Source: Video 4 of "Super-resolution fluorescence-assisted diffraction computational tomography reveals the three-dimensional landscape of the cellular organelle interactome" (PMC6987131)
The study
The authors built a microscope that alternates label-free three-dimensional optical diffraction tomography (ODT), which maps refractive index, with two-dimensional super-resolution fluorescence (Hessian structured illumination microscopy, SIM), and use it on live cells.

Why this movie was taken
It belongs to a series in which one known organelle at a time is fluorescently labelled and compared with the label-free image. Live COS-7 cells, otherwise untreated, are stained with MitoTracker Green, a mitochondria-specific dye. Three panels: the left is labelled MitoTracker Green (SIM fluorescence, in grey); the middle appears to be ODT (brighter means higher refractive index difference, scale Δn -0.013 to 0.027); the right appears to overlay both, fluorescence in red. The printed clock, read as min:s, runs from 00:00 to 02:25; listed timings suggest one image pair about every 5 s. The movie opens on a wide view (scale bar 5 µm) and ends on an enlarged view (scale bar 1 µm).

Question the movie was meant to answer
How do the structures marked by the dye compare with what is visible in the label-free image, in position, shape and movement over time?

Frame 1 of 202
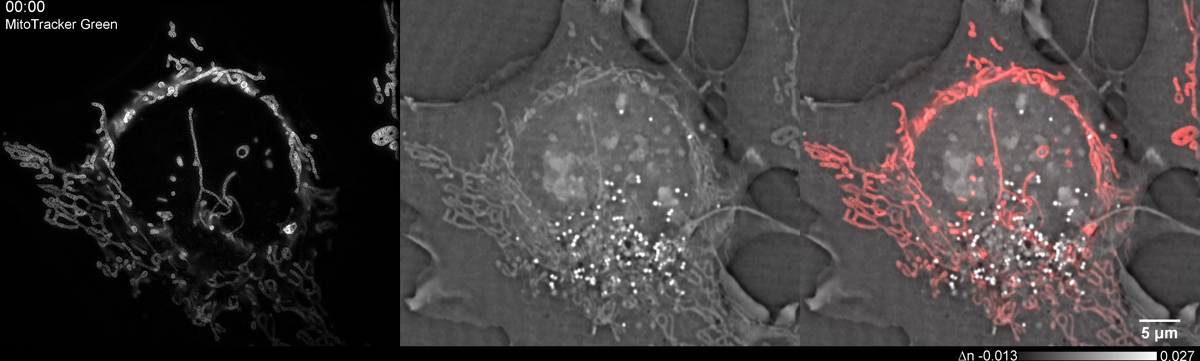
This COS-7 cell keeps its mitochondria as a branched set of tubules packed around the nucleus and reaching toward the cell edges. In mammalian cells, motors carry mitochondria along microtubules, while fusion and fission join and cut them, matching ATP supply and organelle quality to need. MitoTracker Green accumulates in mitochondria and reacts with their proteins. Refractive index instead reports local dry mass without any label, so the experiment asks whether the label-free tubules are these same organelles and move with them.

At the start the network looks healthy: most mitochondria are long and thin, some joined into a mesh in the flanking cytoplasm, with a dense band hugging the nuclear rim and a few short, separate ones beyond it. A long tubule, a small ring and several fragments lie across the nuclear outline, so they probably sit in thin cytoplasm above or below the nucleus, or in folds of its envelope. Many labelled tubules have a faint, slightly denser counterpart in the label-free map. The much denser round granules clustered at one side of the nucleus largely lack dye and are probably lipid droplets; the broad dense patches within the nucleus are probably nucleoli. A single frame cannot yet show transport, fusion or fission.

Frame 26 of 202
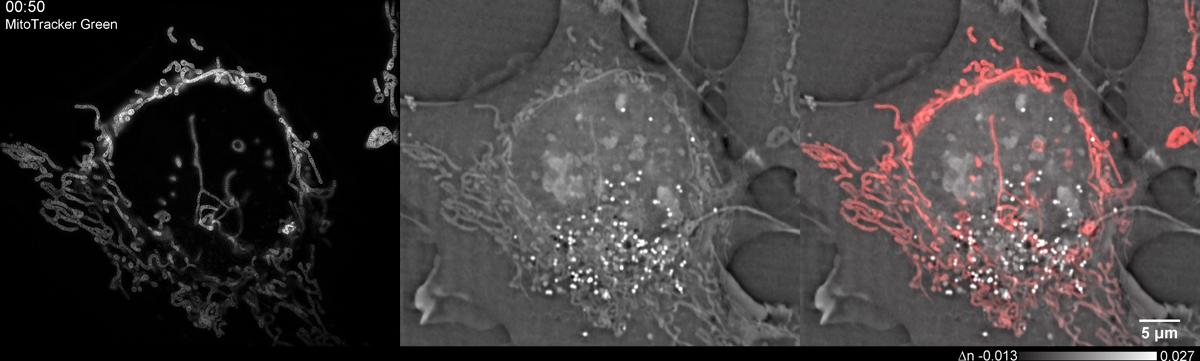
The mitochondria are being pulled, bent and possibly cut within seconds while the network keeps its overall layout. The clearest pull is on a swollen mitochondrion in the neighbouring cell: rounded at first, it draws out a thin tail by 00:40, which has mostly shortened by 00:50. A motor probably pulled membrane along a microtubule and then let go, so tension drew the tail back; in other COS-7 work, kinesin KIF5B extends such thin tubules, which also retract (PMC7478960).

At the nuclear rim, a broad triangular mitochondrion is tied to the tubule bundle by a thin beaded thread. Between 00:25 and 00:30 the thread parts, and the freed body rounds into a paddle that is still separate at 00:50. This is a fission candidate, although the label-free map keeps a denser line across the gap, so a thin or dipping neck is possible.

Beside the nucleus, one tubule bends its tip outward, and tubules bundled along the opposite rim splay apart. The long tubule and ring over the nucleus stay put, although the branches at the tubule's base rearrange. The dense granules jostle faster, still without dye.

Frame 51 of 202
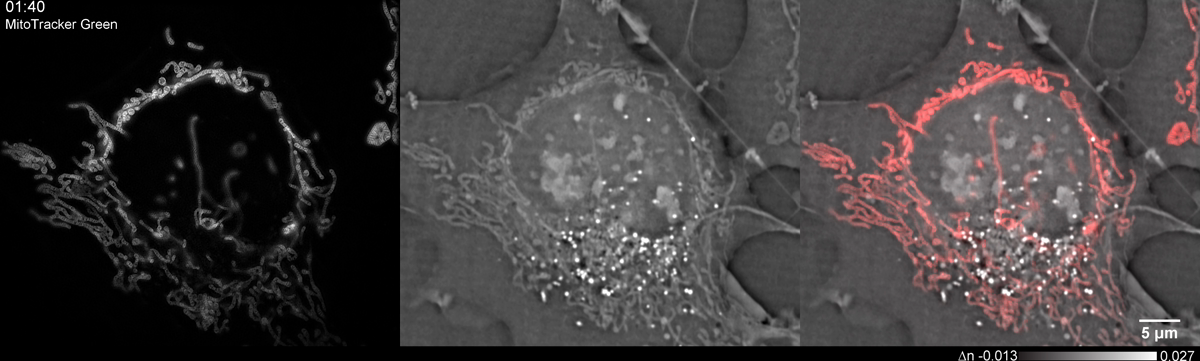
The mitochondria in the flank beside the nucleus are reshaping by pulling tips out and drawing them back, while most tubules keep their places. A hairpin-shaped tubule facing the cell edge opens between 01:05 and 01:15 and then keeps a thin tip pointing outward, as expected if a microtubule motor pulls on it; a break at the bend could look the same, so I cannot call it fission. Lower in the flank, another mitochondrion draws in a fine tail by about 01:05 and becomes stubbier, a second case of the recoil seen earlier in the neighbouring cell. By 01:30 a spur has slid from the perinuclear band across the nuclear outline. The paddle at the nuclear rim stays separate from its former bundle.

The ring and the long tubule over the nucleus blur while the flank stays sharp, probably because they lie at another height and leave the focal plane.

The label-free map adds activity the dye misses: a ridge at the margin of a thin sheet of cytoplasm breaks up and fades, probably a collapsing membrane ruffle. A dense swelling at the base of a thin process, there from the start, changes shape.

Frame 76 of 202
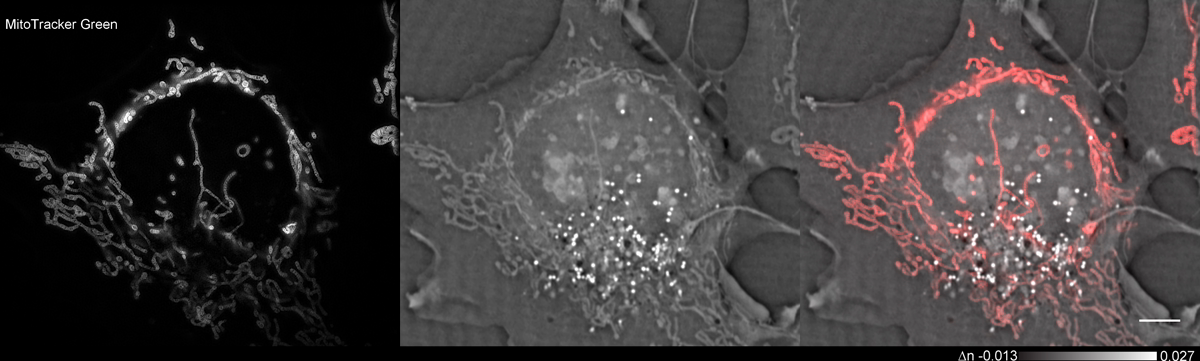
The mitochondria over the nucleus come back into focus while the tips around them are still being pulled. The ring and long tubule sharpen at 02:10, whereas the flank tubules stayed sharp throughout. So the ring had gone out of focus rather than broken, and both probably lie at a different height from the flank, most likely in thin cytoplasm above or below the nucleus. By 02:25 the ring is more egg-shaped.

The swollen mitochondrion in the neighbouring cell draws up a point by 02:10 that lengthens into a spike by 02:25, in a new direction from its first tail. This fits renewed motor pulling, and no recoil is seen this time. The spur at the nuclear rim draws back after 01:40 and by 02:10 joins a small branched cluster.

The paddle at the opposite rim still faces its former bundle across a dye-free gap now that focus has returned, which makes a real separation more likely, though not certain.

The last image has no printed clock and repeats the view from 00:10, so its differences from 02:25 are not movement. The dense granules still lack dye.

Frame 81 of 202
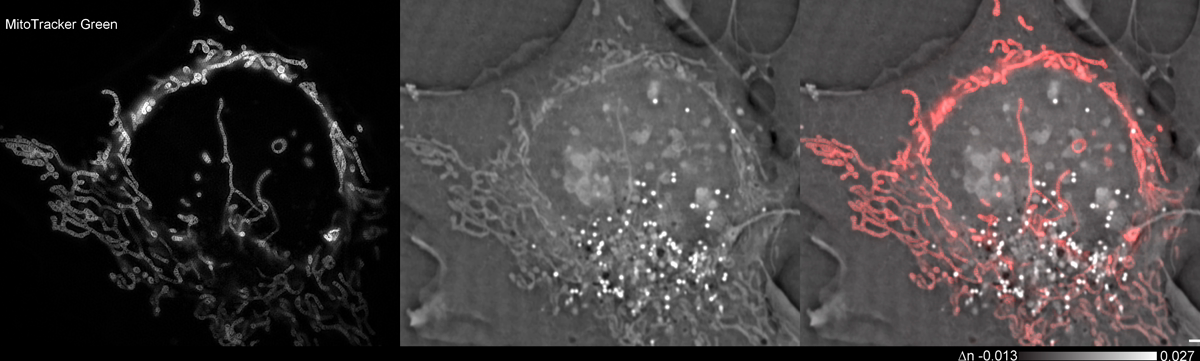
The mitochondria do not visibly change here. Tubules, ring and even the restless dense granules keep the same relative positions as the view enlarges, because this is one held image, matching the wide view at 00:10, and it says nothing about motility.

The enlargement does show internal organization. The long tubule over the nucleus carries fine cross-bands of MitoTracker, probably groups of folded inner membrane (cristae), which hold the respiratory machinery; other Hessian SIM work with this dye has resolved cristae in COS-7 cells (PMC7603527), though reconstruction noise can mimic bands. The label-free map shows that tubule only as a faint line, reporting its mass but not these folds. One dense granule sits where tubules gather at the nuclear rim, possibly a lipid droplet touching mitochondria, although overlap in depth could look the same.

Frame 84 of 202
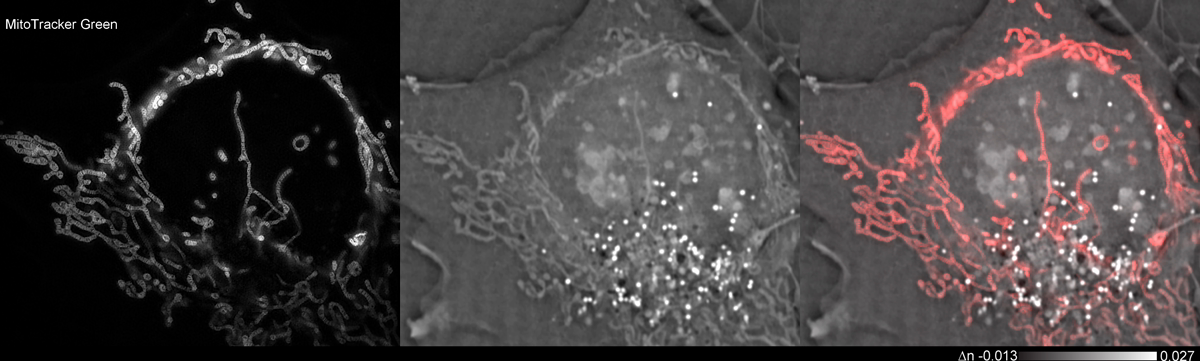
The mitochondria show no visible change here. The tubules, the ring and even the dense granules, which jostled earlier, keep their relative positions as the view enlarges, so this is still the same held image and gives no evidence about transport, fusion or fission.

The enlargement adds a little on internal structure. The short curved tubule over the nucleus and a tubule splaying from the nuclear rim also carry fine cross-bands of MitoTracker, so the banding is not peculiar to the long tubule. That fits grouped cristae somewhat better, although reconstruction artefacts could band several tubules alike. Where the rim bundle ends, one mitochondrion widens into a triangle with small dye-poor gaps, probably a flattened sheet or several tubules folded closely together. The ring has a faint, slightly denser rim in the label-free map, overlapping a dense nuclear patch, so even this small mitochondrion is partly visible without dye. Its centre lacks dye and is less dense than the rim, so it is probably a mitochondrion curled around ordinary cytoplasm, though a cup or swollen sphere cut by the focal plane could look similar.

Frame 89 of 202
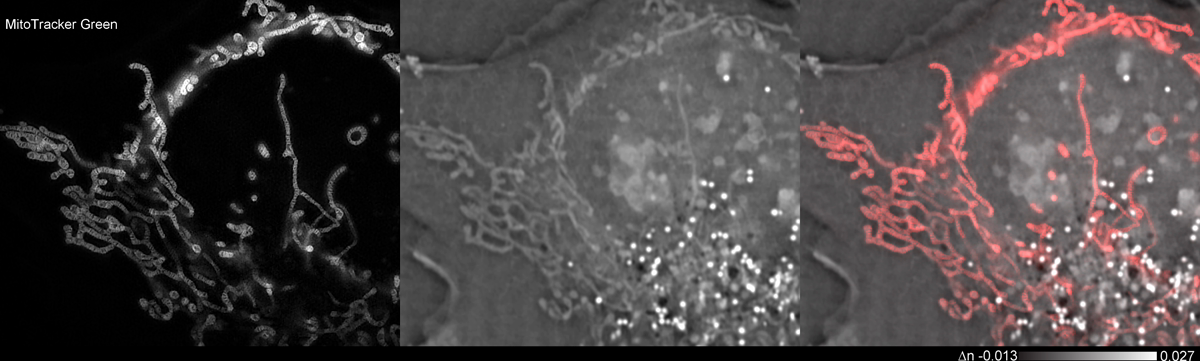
The mitochondria again do not visibly change. Tubules, ring and the normally restless dense granules all keep their relative positions as the view enlarges, so this is still the same held image, with no evidence about transport, fusion or fission.

The closer view shows that mitochondria in the flank mesh are cross-banded too, as is much of the rim bundle. Grouped cristae are probably a general feature of this network rather than of the tubules over the nucleus, although a reconstruction artefact would also be widespread. The label-free map follows many of the same flank tubules as slightly dense lines but does not resolve their bands.

The long tubule carries a short side knob partway along, possibly a budding or retracted branch, a tiny loop, or a small mitochondrion touching it. Two dense, dye-free granules sit beside the curved tubule's tip, but their proximity here cannot establish contact.

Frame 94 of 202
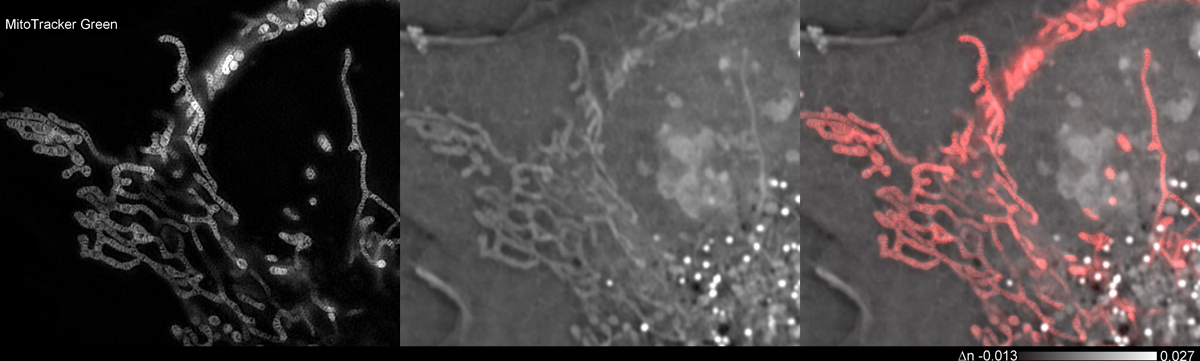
The mitochondria again show no visible change: the tubules, the fragments over the nucleus and the dense granules keep their relative positions as the view enlarges, so this is still the same held image and cannot inform on transport, fusion or fission.

The closer view shows where label-free detection of mitochondria works less well. In the flank, where the cytoplasm is probably thin and even, most dye-marked tubules have a matching denser line. The short rods and dots of MitoTracker lying along the margin of the large, lobed nucleolus have no clear counterpart of their own. They probably add too little mass to stand out against the nuclear background, or they sit above or below the plane mapped. They may be separate small mitochondria or pieces of tubules crossing the focal plane.

The long tubule's side knob looks triangular with a small dye-poor centre, so a tiny loop or folded branch is possible.

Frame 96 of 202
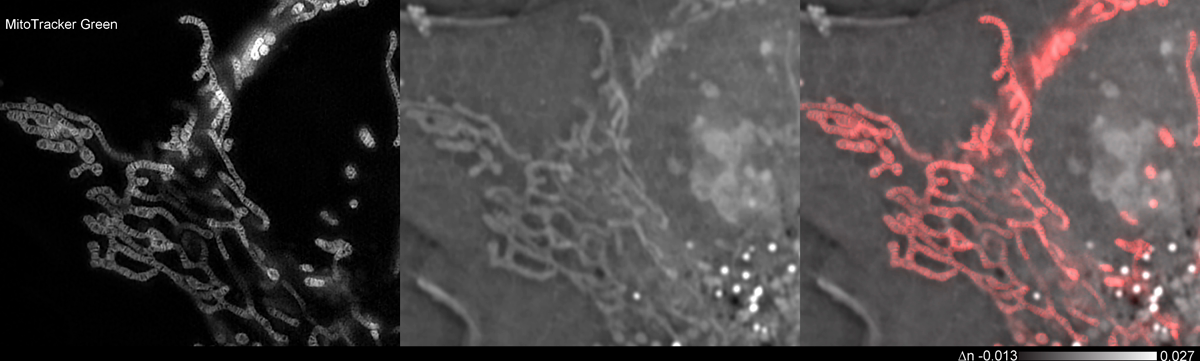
The mitochondria again show no visible change. Tubules, nuclear fragments and dense granules keep their relative positions as the view enlarges and shifts toward the flank, so this is still the same held image, with no evidence about transport, fusion or fission.

Most of the MitoTracker-marked rods and dots over the nucleus lie beside the large nucleolus rather than within it. Masking by nucleolar mass is therefore a weak explanation for their missing label-free counterparts; a different depth, or too little mass against the nuclear background, is more likely.

At the nuclear rim, two cross-banded tubules lie side by side, separated by a dye-poor gap that closes farther along. They may be neighbours sharing a microtubule track or branches of one mitochondrion, since touching membranes look the same as joined ones here. The rim bundle beside them is brighter and hazier, with bands harder to see, probably because mitochondria stack in thicker cytoplasm.

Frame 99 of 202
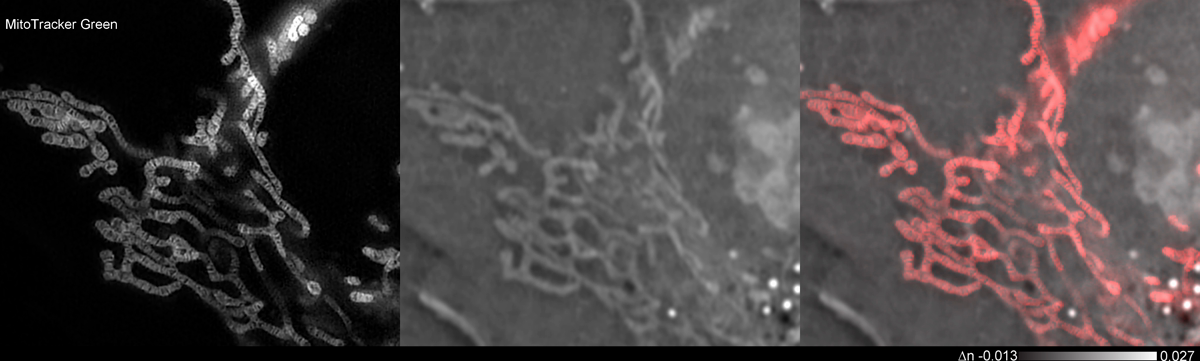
The mitochondria again show no visible change. The flank mesh, the tubules at the nuclear rim and the dense granules keep their relative positions as the view enlarges, so this still looks like one held image and says nothing about transport, fusion or fission.

The closer view shows that mitochondria in the mesh do not all carry the same MitoTracker signal. One rounded loop inside it is much dimmer than the cross-banded tubules around it, yet the label-free map still outlines it as a faintly denser line. It probably lies slightly off the fluorescence focal plane, since other dim tubules nearby also look hazy; lower dye uptake is possible too. For such mitochondria, refractive index may trace the shape about as well as the dye.

One rim-side tubule ends in a small bulb with a bright edge and paler centre, possibly a swollen tip or a tubule turning through the focal plane. A lone dense granule nearby lacks dye, probably another lipid droplet.

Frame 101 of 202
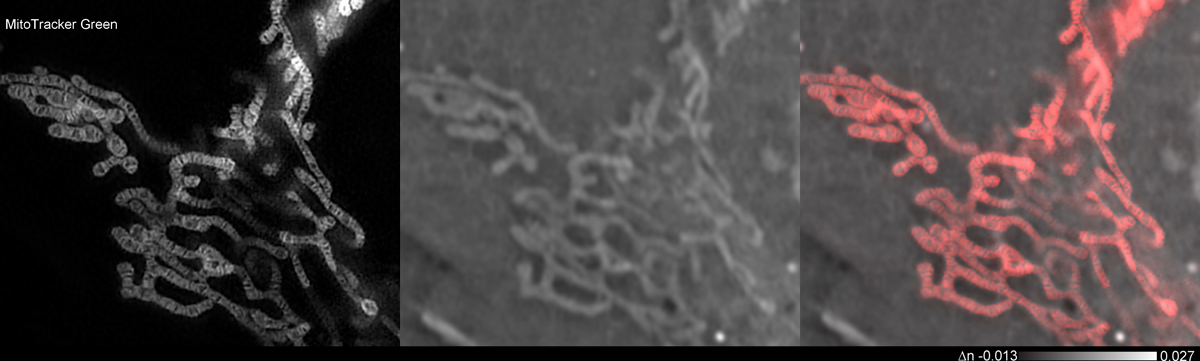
The mitochondria again show no visible change. The flank mesh, the rim tubules and the few dense granules still in view keep their relative positions as the view enlarges, so this still looks like one held image, silent on transport, fusion or fission.

The enlargement shows that the bands inside the rim tubules are uneven: some dye-poor gaps are narrow slits, others broader oval spots. The broader ones may be matrix pockets between cristae groups. In other super-resolution work such pockets can hold mitochondrial DNA, but nothing here marks DNA, and reconstruction noise could also make spots.

Beside the rim, several short mitochondrial arms meet in a star, with one arm fading into haze, probably as it leaves the focal plane. It could be a branched mitochondrion or several crossing at different depths. The tubule-end bulb now resolves as a small ring with a dye-poor centre, favouring a swollen tip or tight curl.

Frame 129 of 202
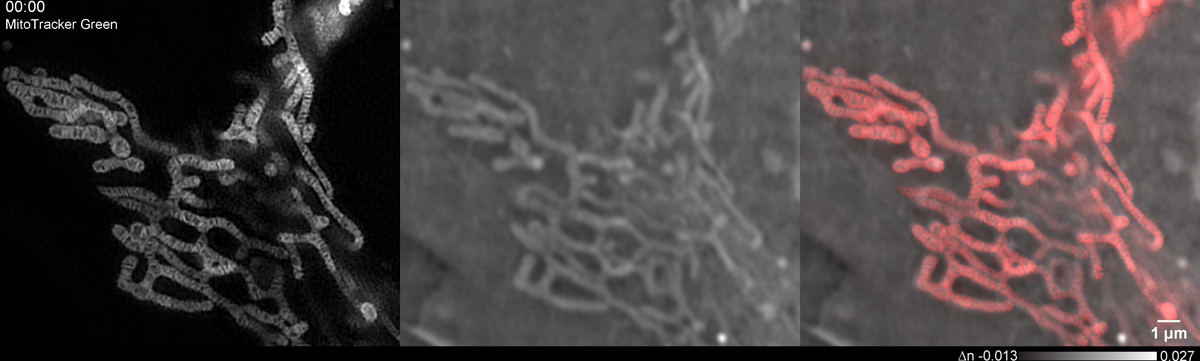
The mitochondria differ from the held view because the enlarged recording starts over at 00:00: this image matches the opening of the wide recording, and the held view its 00:10. The differences therefore have a direction, from here to the held view ten seconds later.

They show which parts of the network are pliable. One flank mitochondrion that tapers here to a fine outward point becomes a hairpin by 00:10, while a nearby straight rod, with a moderately dense granule at its tip, becomes V-shaped. Motor pulling along microtubules against membrane tension probably drives such changes. The label-free map at the tapered site already suggests a rounded hook, possibly because the two images were taken moments apart and the tip moved.

MitoTracker marks a thin bridge across the mesh that at 00:10 keeps only a faint dense link with little dye, so this bridge is losing dye rather than forming; thinning, fission or a focus change could do this. Most junctions and the fine cross-bands persist in both images, making grouped cristae somewhat more likely, though not excluding a reconstruction artefact.

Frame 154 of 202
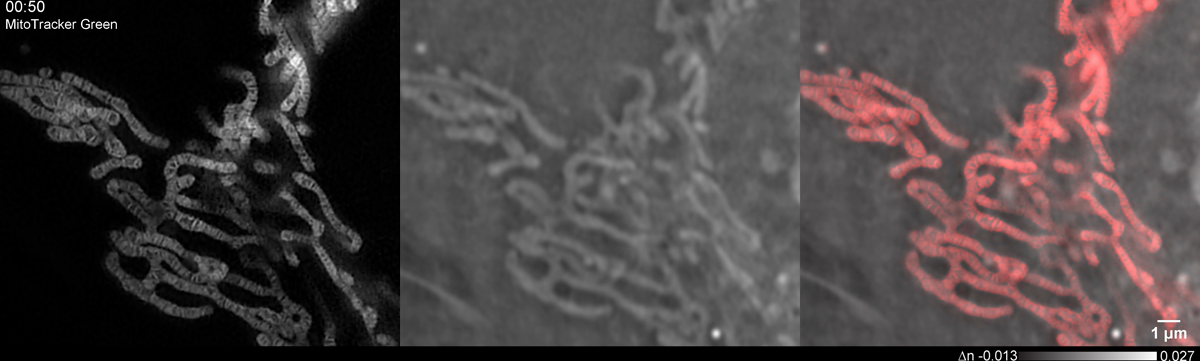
The mitochondrial network is being parted, touched and restretched within seconds. By 00:10 the bridge across the mesh has lost its dye, and by 00:15 its label-free link has gone too, merging two openings into one; it stays gone to 00:50. Drp1-driven fission would fit, although a loose contact parting could look similar. By 00:15 the upper tubule also separates from its dim continuation, but its freed end reaches back and dye runs across the gap again by 00:35–00:40. Fusion, end-to-end contact or a brief dip out of focus are all possible. A moderately dense, dye-free granule lies at the bridge's end at 00:05, and one lies at the freed tip at 00:25.

Lower in the mesh, a tubule tip touches its neighbour by about 00:10, closes a loop, and parts by 00:45 to leave a free end, so contact need not become a lasting join.

The tapered mitochondrion recoils into a rounded hook by 00:05, matching what the label-free map already showed at 00:00. By 00:35 a curved arm reaches out from the star-shaped group, while the long tubule's tip draws back from the comb-shaped mitochondrion. The label-free map follows both changes but does not resolve the cross-bands.

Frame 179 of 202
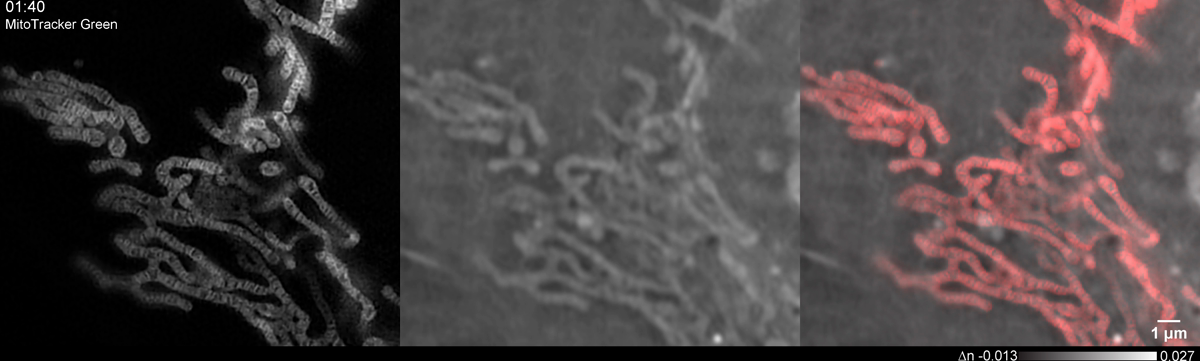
The mesh keeps remodelling by bending and sliding, while a dense, dye-free granule moves in and stays against a mitochondrion. The granule leaves the space under the hooked tubule after 00:55, travels roughly 1 µm to the long tubule below by about 01:05–01:15, then stays there to 01:40, with a second, paler body beside it from 01:25. Its density is nearer that of LysoView-stained lysosomes than of LipidSpot-stained droplets in this study's companion movies, so a lysosome docking at a contact site is more likely than a droplet, unless it is a droplet too small to resolve; overlap in depth could look the same as contact.

The hairpin mitochondrion next to it closes into a broad mass by 01:05, then shows two parallel arms again, so its shape is flexible rather than cut. The hook facing the cell edge blurs, opens and holds a hazy tip outward from 01:20; this is the same opening seen in the wide view, and it does not recoil by 01:40. In the mesh, a long diagonal tubule looks continuous around 01:05–01:15, where a blunt knot stood at 00:50. Fusion is possible, but so is unfolding or sliding into line. The label-free map follows the larger rearrangements and alone reveals the granule's path.

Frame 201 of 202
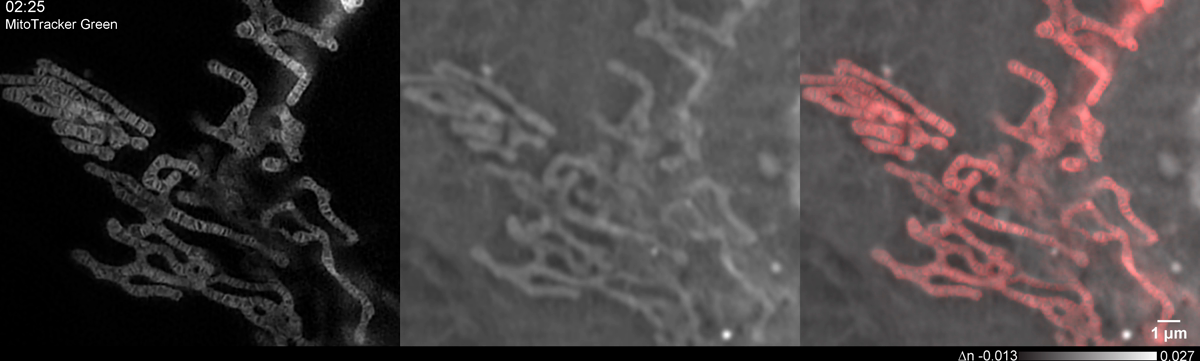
The mitochondria keep pulling tips out to the end, and some contacts prove brief. A small rounded mitochondrion at the end of the nearby bundle draws a thin thread toward the curled mitochondrion by 02:10, then shortens to a stub by 02:15. Kinesin-driven tubulation that failed to make a lasting join would fit. Between 02:15 and 02:25 the hairpin loses its two parallel arms, and one arm reaches outward; the neighbouring curled arm tightens. The hook's tip at the cell edge, by contrast, stays extended.

The dense granule is still bright at the long tubule at 02:05 and gone by 02:10, so it did not dock permanently; it left the site or the mapped depth. The diagonal mesh tubule again ends in a blunt knot by 01:50, with a dye-poor centre by 02:10, which favours sliding or folding over a lasting fusion.

The label-free map follows the hairpin's opening and the long tubule, confirming the match in position and motion, while MitoTracker alone resolves the cross-bands, which persist as tubules move and so fit cristae.

